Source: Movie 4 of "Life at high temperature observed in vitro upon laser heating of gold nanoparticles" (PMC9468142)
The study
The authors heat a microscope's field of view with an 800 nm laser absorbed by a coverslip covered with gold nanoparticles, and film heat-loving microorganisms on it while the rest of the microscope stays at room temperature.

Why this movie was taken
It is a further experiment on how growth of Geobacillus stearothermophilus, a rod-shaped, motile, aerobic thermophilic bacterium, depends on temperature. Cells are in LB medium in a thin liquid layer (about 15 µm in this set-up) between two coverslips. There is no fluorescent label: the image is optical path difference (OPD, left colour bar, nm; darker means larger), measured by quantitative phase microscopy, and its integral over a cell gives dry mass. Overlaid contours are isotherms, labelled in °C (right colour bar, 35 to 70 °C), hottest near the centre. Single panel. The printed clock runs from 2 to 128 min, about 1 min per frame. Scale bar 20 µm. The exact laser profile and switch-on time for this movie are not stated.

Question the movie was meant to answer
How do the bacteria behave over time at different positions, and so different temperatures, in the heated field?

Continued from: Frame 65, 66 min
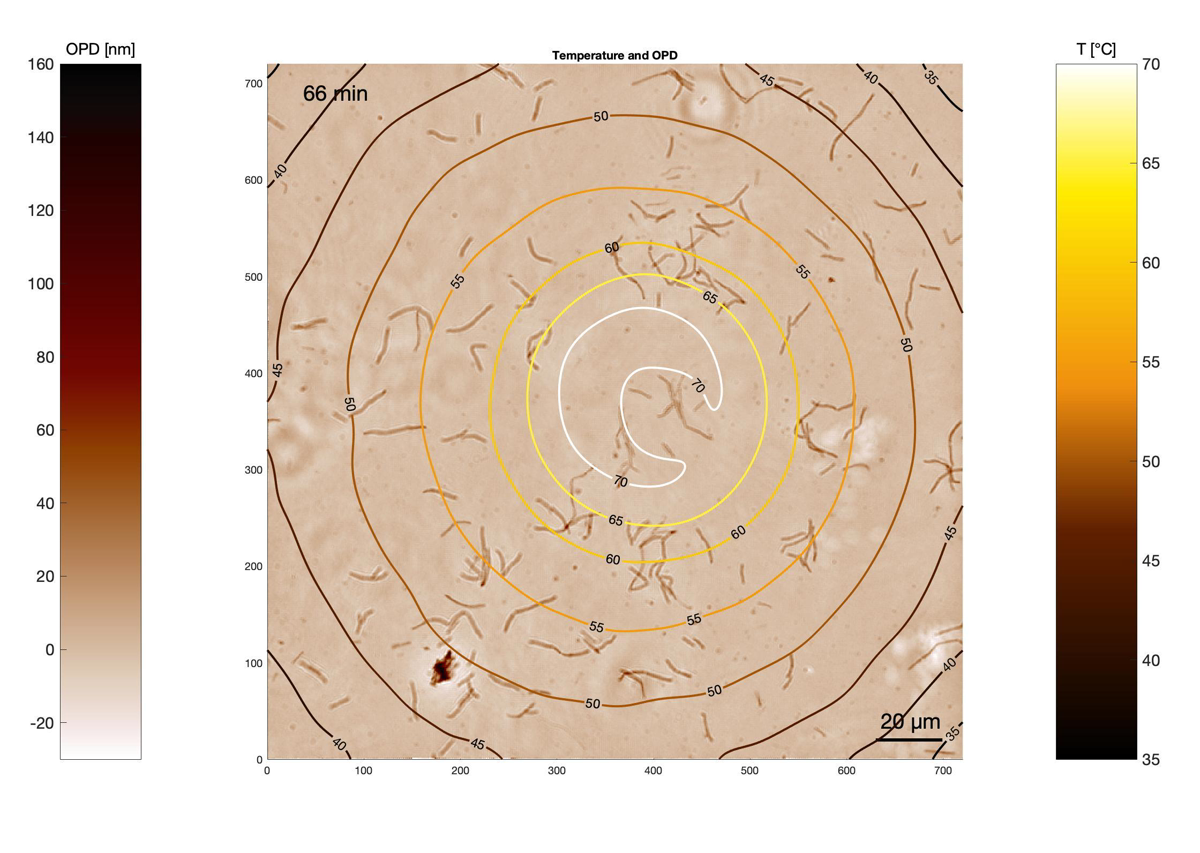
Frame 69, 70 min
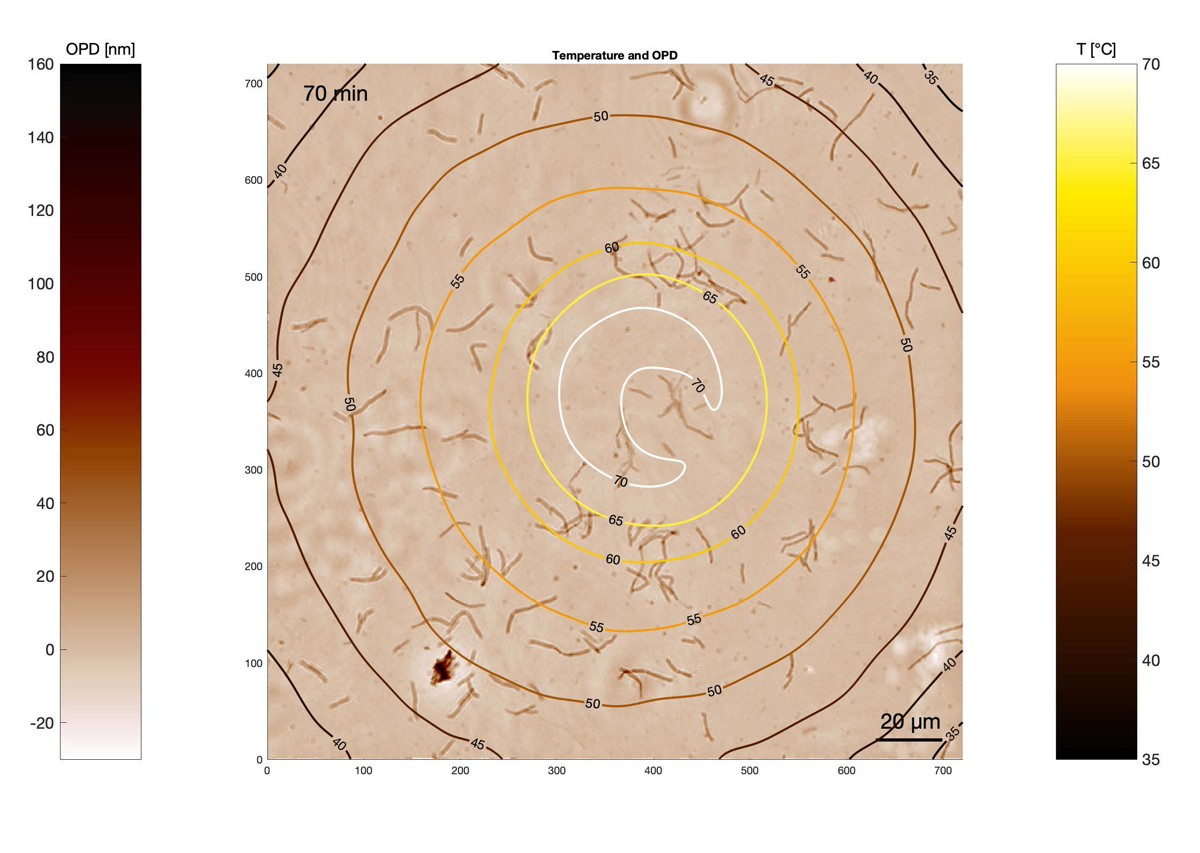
The chains at about 58 to 65 °C are probably still growing, but over these four minutes they mainly rearrange. In the largest group, between the 60 and 65 °C contours, chains shift and bend into a more open, looping network, while a smaller group across the heated centre becomes more tangled near the 65 °C contour. Elongating chains held to the glass at some points can buckle and push one another aside, although flagella or liquid flow could also move them. The interval is too short to separate a modest gain in length from changed overlap.

The attached rods and hooked chains at 50 to 55 °C stay almost unchanged, so the slower growth outside the warm band persists. The central group near 70 °C also stays still and intact, adding no sign of recovery. Diffuse rings spread and shift between about 45 and 50 °C, and a blurred patch appears beside attached cells at 60 °C by 70 min, probably from cells passing out of focus. Arriving swimmers therefore remain a possible contributor even within the growing band.

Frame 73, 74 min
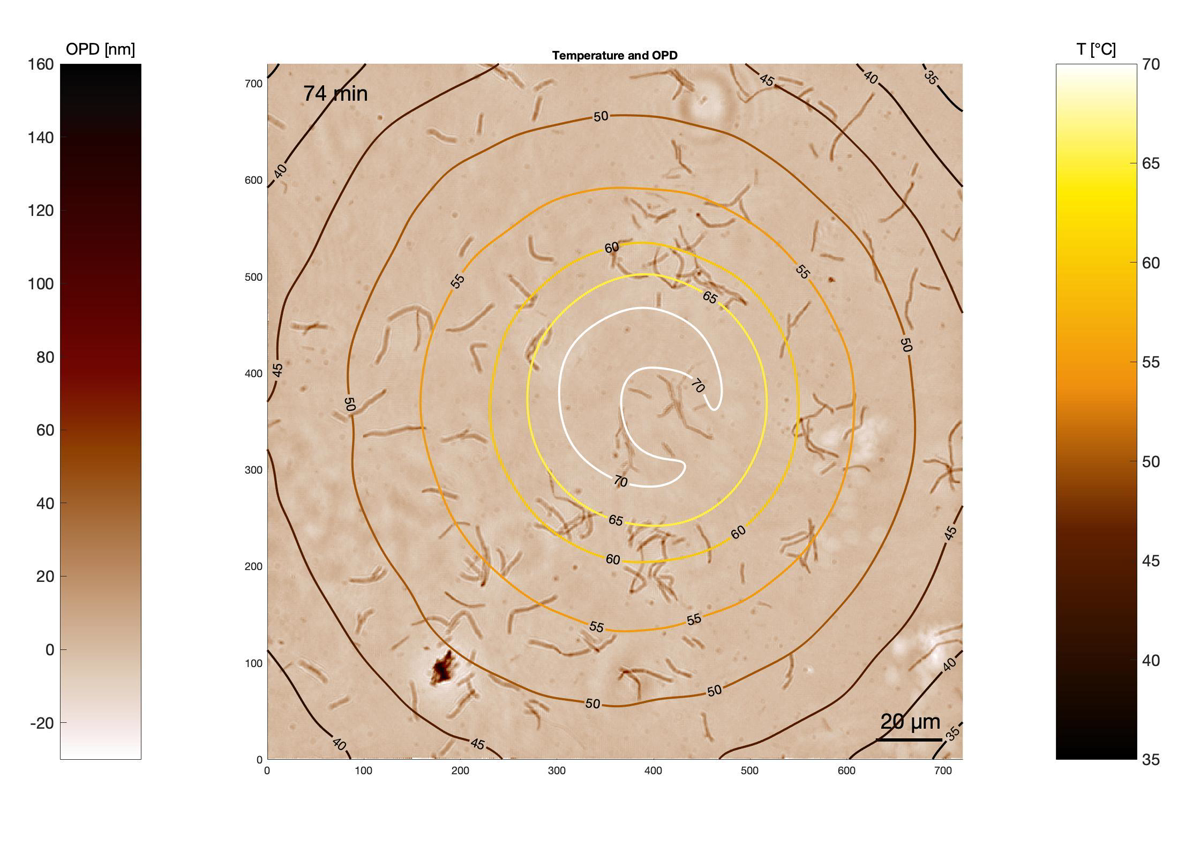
The chains at about 58 to 65 °C are probably still elongating slowly, but four minutes add no gain that can be told apart from bending and overlap. One chain shows why: at 70 min its free end reaches past the 65 °C contour toward the hotter centre, then within a minute or two it swings back to lie near that contour, with its base still in the tangle. A partly anchored chain turned by flagella, flow or jostling would do this, so reaching hotter ground briefly is not evidence of growth there.

The blurred patch beside attached cells near 60 °C clears by about 72 min and leaves those cells much as before, which supports passing out-of-focus cells rather than local division. Between 50 and 55 °C, one small group changes shape from minute to minute, probably as rods pivot or arrive, while most neighbours stay unchanged. The cells at about 70 °C remain still and intact, again without visible recovery or lysis.

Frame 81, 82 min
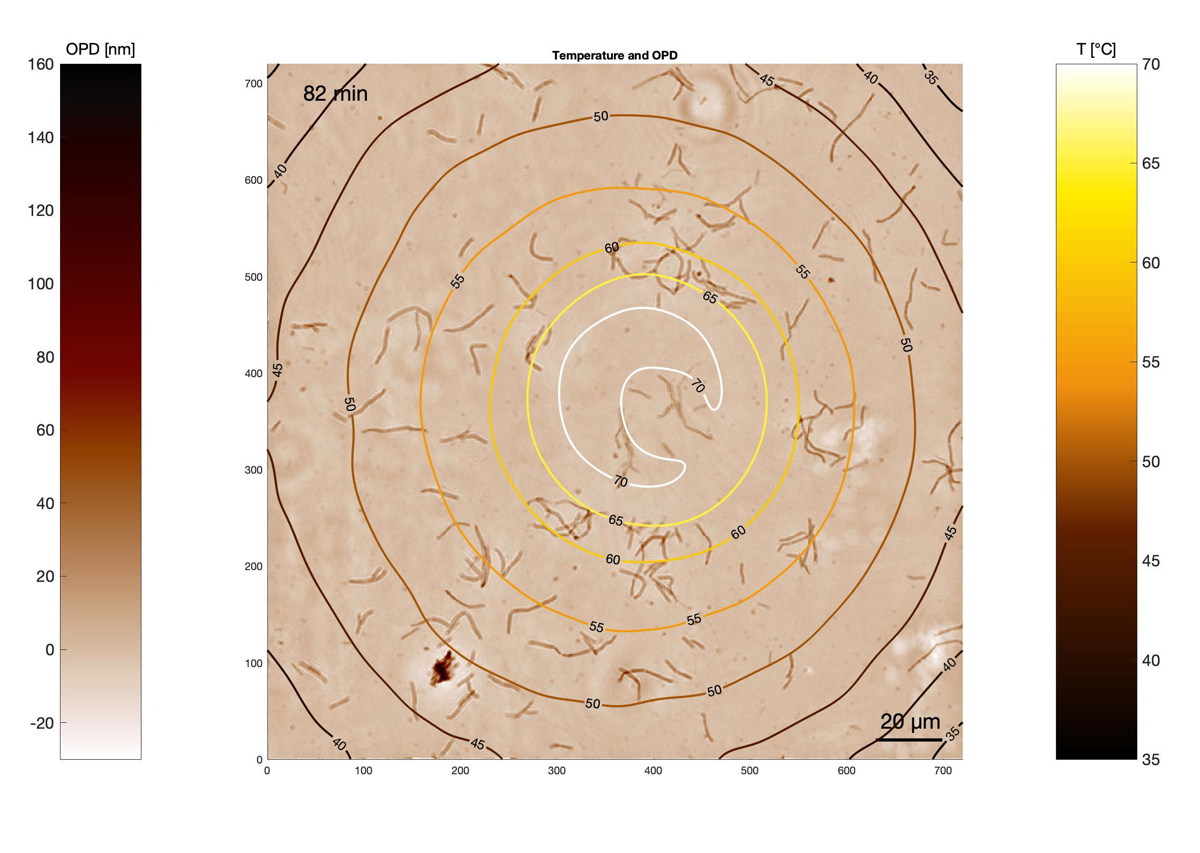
The chains at about 57 to 65 °C keep elongating, and eight minutes now add a modest gain beyond their bending. Dry mass on the glass at 60 to 65 °C reaches about 3.4 times its early level, and at 55 to 60 °C nearly twice. On the 60 °C contour's cooler side, one open group grows into longer, angled chains that almost enclose a patch of medium and reach toward 55 °C. Across the heated centre, the tangle near 65 °C spreads along that contour, and a neighbouring group extends into the 55 to 60 °C band. Gains in separate, already occupied places fit wall growth and division without separation. Pivoting contributes too: a long chain that lies near the 65 °C contour until 76 min swings to its cooler side at 77 min and folds back into its tangle by 82 min.

Rods and hooked chains at 50 to 55 °C change far less, with about 20% more mass there than at the start, so the warm band's lead widens. The cells near 70 °C stay still and intact, making arrest or death likelier, but not proven. Diffuse rings between 45 and 50 °C show that cells are probably still moving out of focus.

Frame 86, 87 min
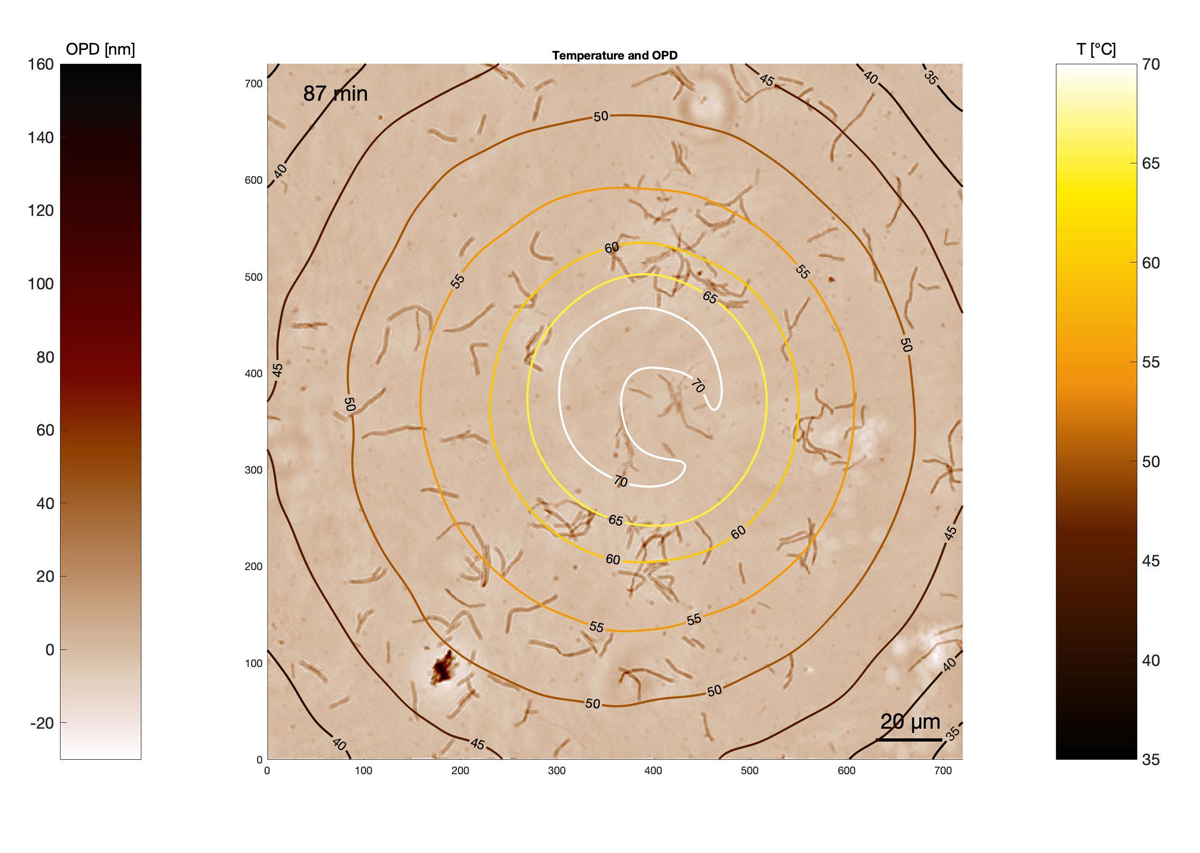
The chains at about 57 to 65 °C are probably still elongating, but these five minutes mainly show them shifting against one another. In the tangle along the 65 °C contour, chains cross and separate from minute to minute, and the largest group across the heated centre also rearranges between 60 and 65 °C. Chains held to the glass at only some points would buckle or pivot like this as they lengthen, though flow or flagella could also turn them, and overlap hides any small gain in length.

The attached rods and hooked chains between 50 and 55 °C keep their shapes and lengths, so they remain delayed or are growing too slowly to see. Diffuse rings among them fade by about 86 min and leave them unchanged, as expected if out-of-focus cells passed through the liquid without settling there. The cells near 70 °C remain still and intact, so their state is no clearer.

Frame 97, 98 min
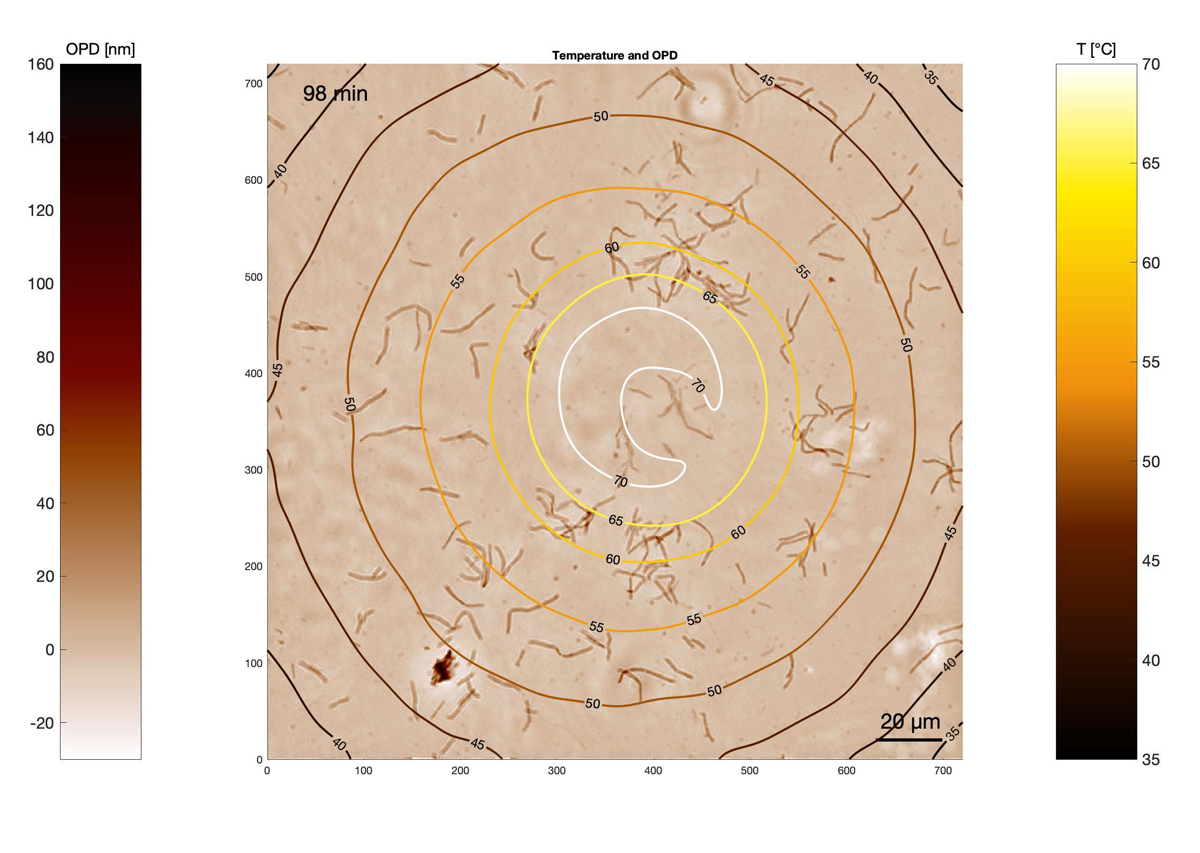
The chains at about 57 to 65 °C keep elongating, but far below what such bacteria can do. Between the 60 and 65 °C contours, the largest group fills in with longer, crossing chains, and the open group on the cooler side of 60 °C gains a little. Dry mass on the glass there has risen about 1.8-fold since 52 min, whereas doubling every 15 to 25 minutes would have multiplied it roughly four- to eightfold. A related *Geobacillus* doubles in about 19 minutes at 62 to 66 °C in well-aerated culture, and its growth turns linear once oxygen runs short [PMC10689506]. Limited oxygen in the thin film could therefore slow these cells, or some daughters may detach and swim away, hiding part of the growth.

Elsewhere near 65 °C, a few rods lying along the contour draw into a compact, darker bundle by about 96 to 98 min, so their higher OPD probably reflects overlap rather than new mass. Diffuse rings drift through the 45 to 55 °C zone, as expected of out-of-focus cells, while most attached rods there change little. The cells near 70 °C still show neither growth nor lysis.

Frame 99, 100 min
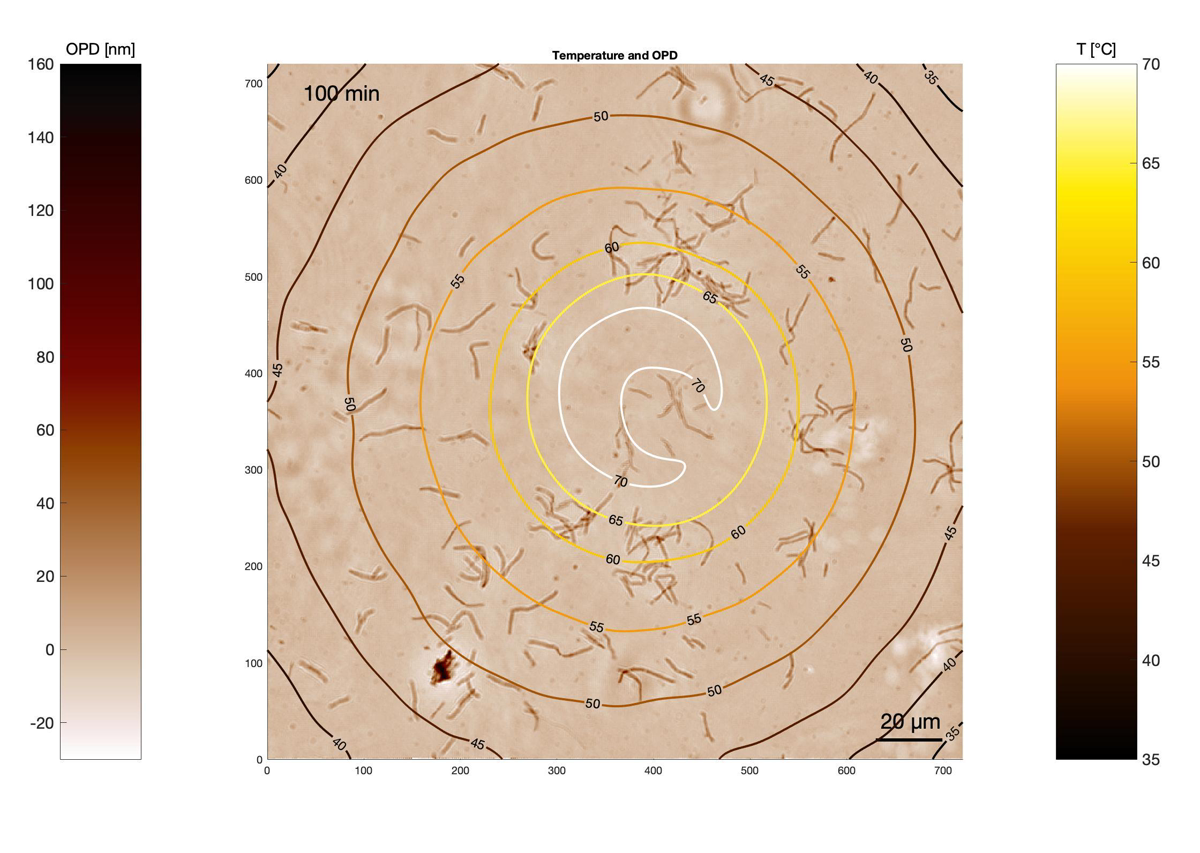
Two minutes add no growth that can be resolved. Even a 15-minute doubling would lengthen a chain by only about 10%, and the chains at about 57 to 65 °C keep nearly the same lengths and crossings. The compact bundle near 65 °C stays together while its rods shift slightly, and a fan-shaped group at 55 °C rearranges, as loosely anchored cells pivoting would.

The liquid population changes faster. Diffuse rings appear near 55 °C at 99 min, and by 100 min they lie farther out, around and below the hooked chain between 50 and 55 °C and toward 45 °C. They are probably out-of-focus cells swimming or carried by flow. A short rod that lay between the 50 and 55 °C contours at 98 min shifts roughly 7 µm to the 50 °C contour by 99 min and is still there a minute later. Such a rod moves in from elsewhere, so new rods in cooler zones need not be daughters. The cells near 70 °C remain still and intact.

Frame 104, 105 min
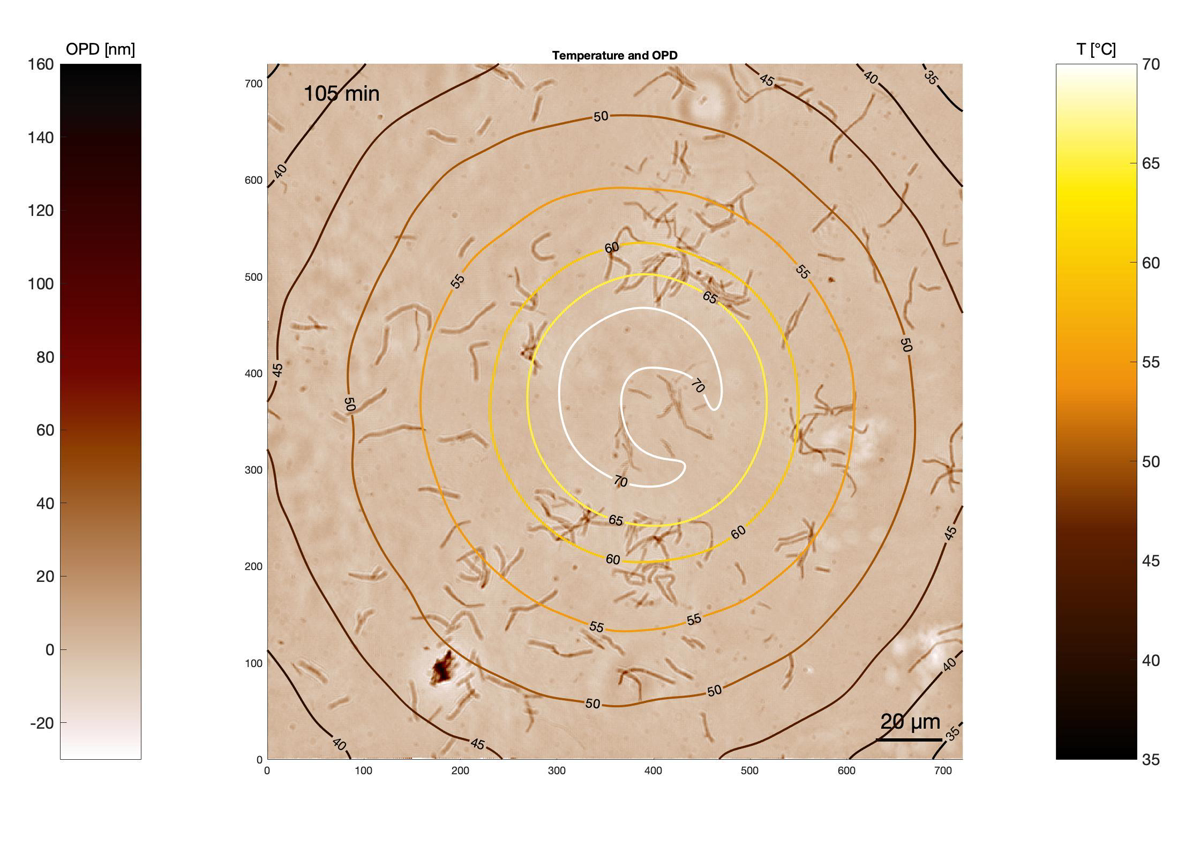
The warm-band chains still grow too slowly for five minutes to add a clear gain, so what shows is mainly rearrangement. Between 60 and 65 °C, the largest group shifts its crossings, and in the group across the heated centre a chain swings into an arc just on the cooler side of the 65 °C contour. The compact bundle near 65 °C changes outline but stays together.

Two kinds of cells persist side by side: attached chains and cells moving in the liquid. Diffuse rings around the hooked chain between 50 and 55 °C fade, return by about 103 min, then fade again, while the hooked chain stays put. In the related *Bacillus subtilis*, one sigma factor, SigD, switches on both flagella and the enzymes that split daughters apart, so non-motile chains and single swimmers coexist. A similar split is possible here but untested. The cells near 70 °C remain still and intact.

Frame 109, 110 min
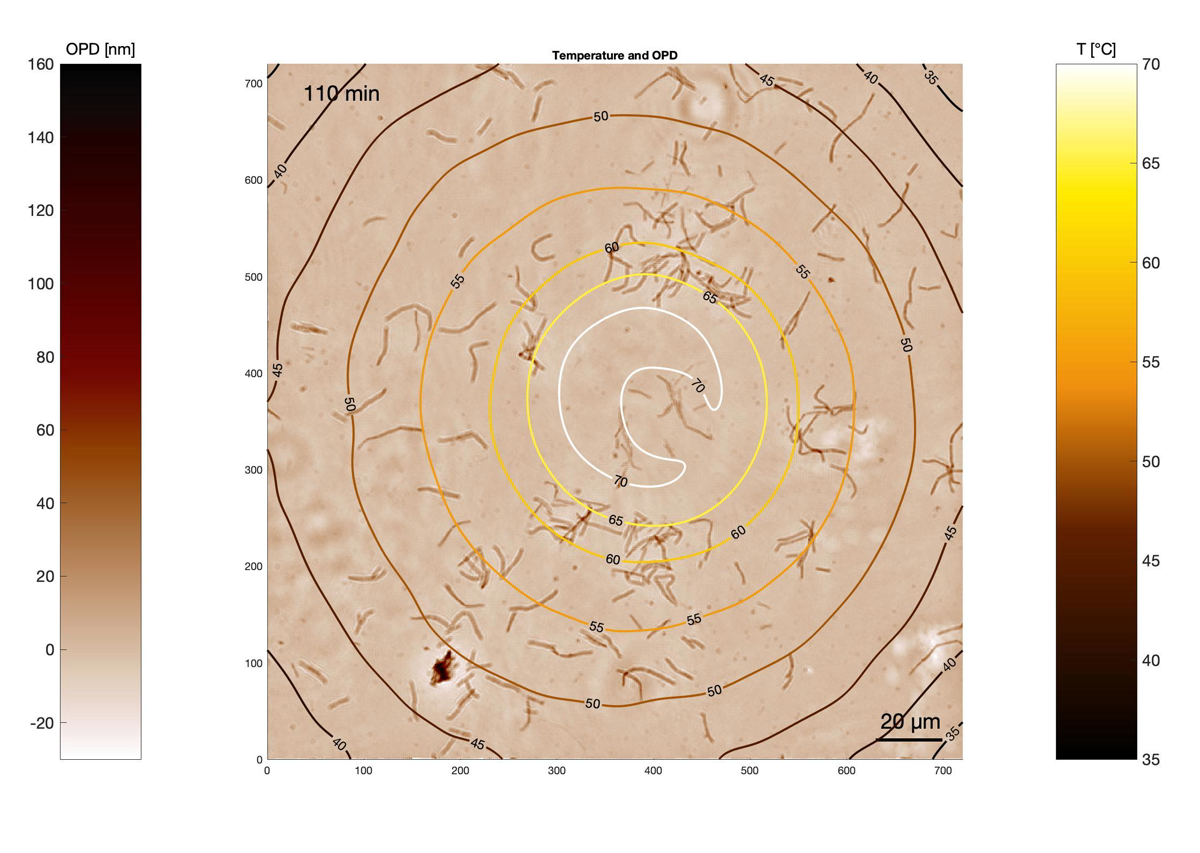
The warm-band chains still grow too slowly for five minutes to show a clear gain. Between 60 and 65 °C, the largest group mainly shifts its crossings, and the tangle across the heated centre opens out along the 65 °C contour as chains slide and swing. Buckling of slowly lengthening, partly anchored chains may contribute, but pivoting alone would look the same.

In cooler medium, cells change place without visible growth. Between 45 and 50 °C, a few loosely crossed rods draw into a tighter, side-by-side cluster. A short rod lying across the 50 °C contour turns in place until 108 min, then moves to its cooler side and is roughly 10 µm away by 110 min. Turning at one spot and then leaving suggests weak attachment to the glass that gives way. Diffuse rings strengthen again near 45 to 50 °C by 110 min, so out-of-focus cells probably still pass through the liquid.

The longer hooked chains at 50 to 55 °C and the cells near 70 °C remain essentially unchanged, so the growth difference with temperature persists.

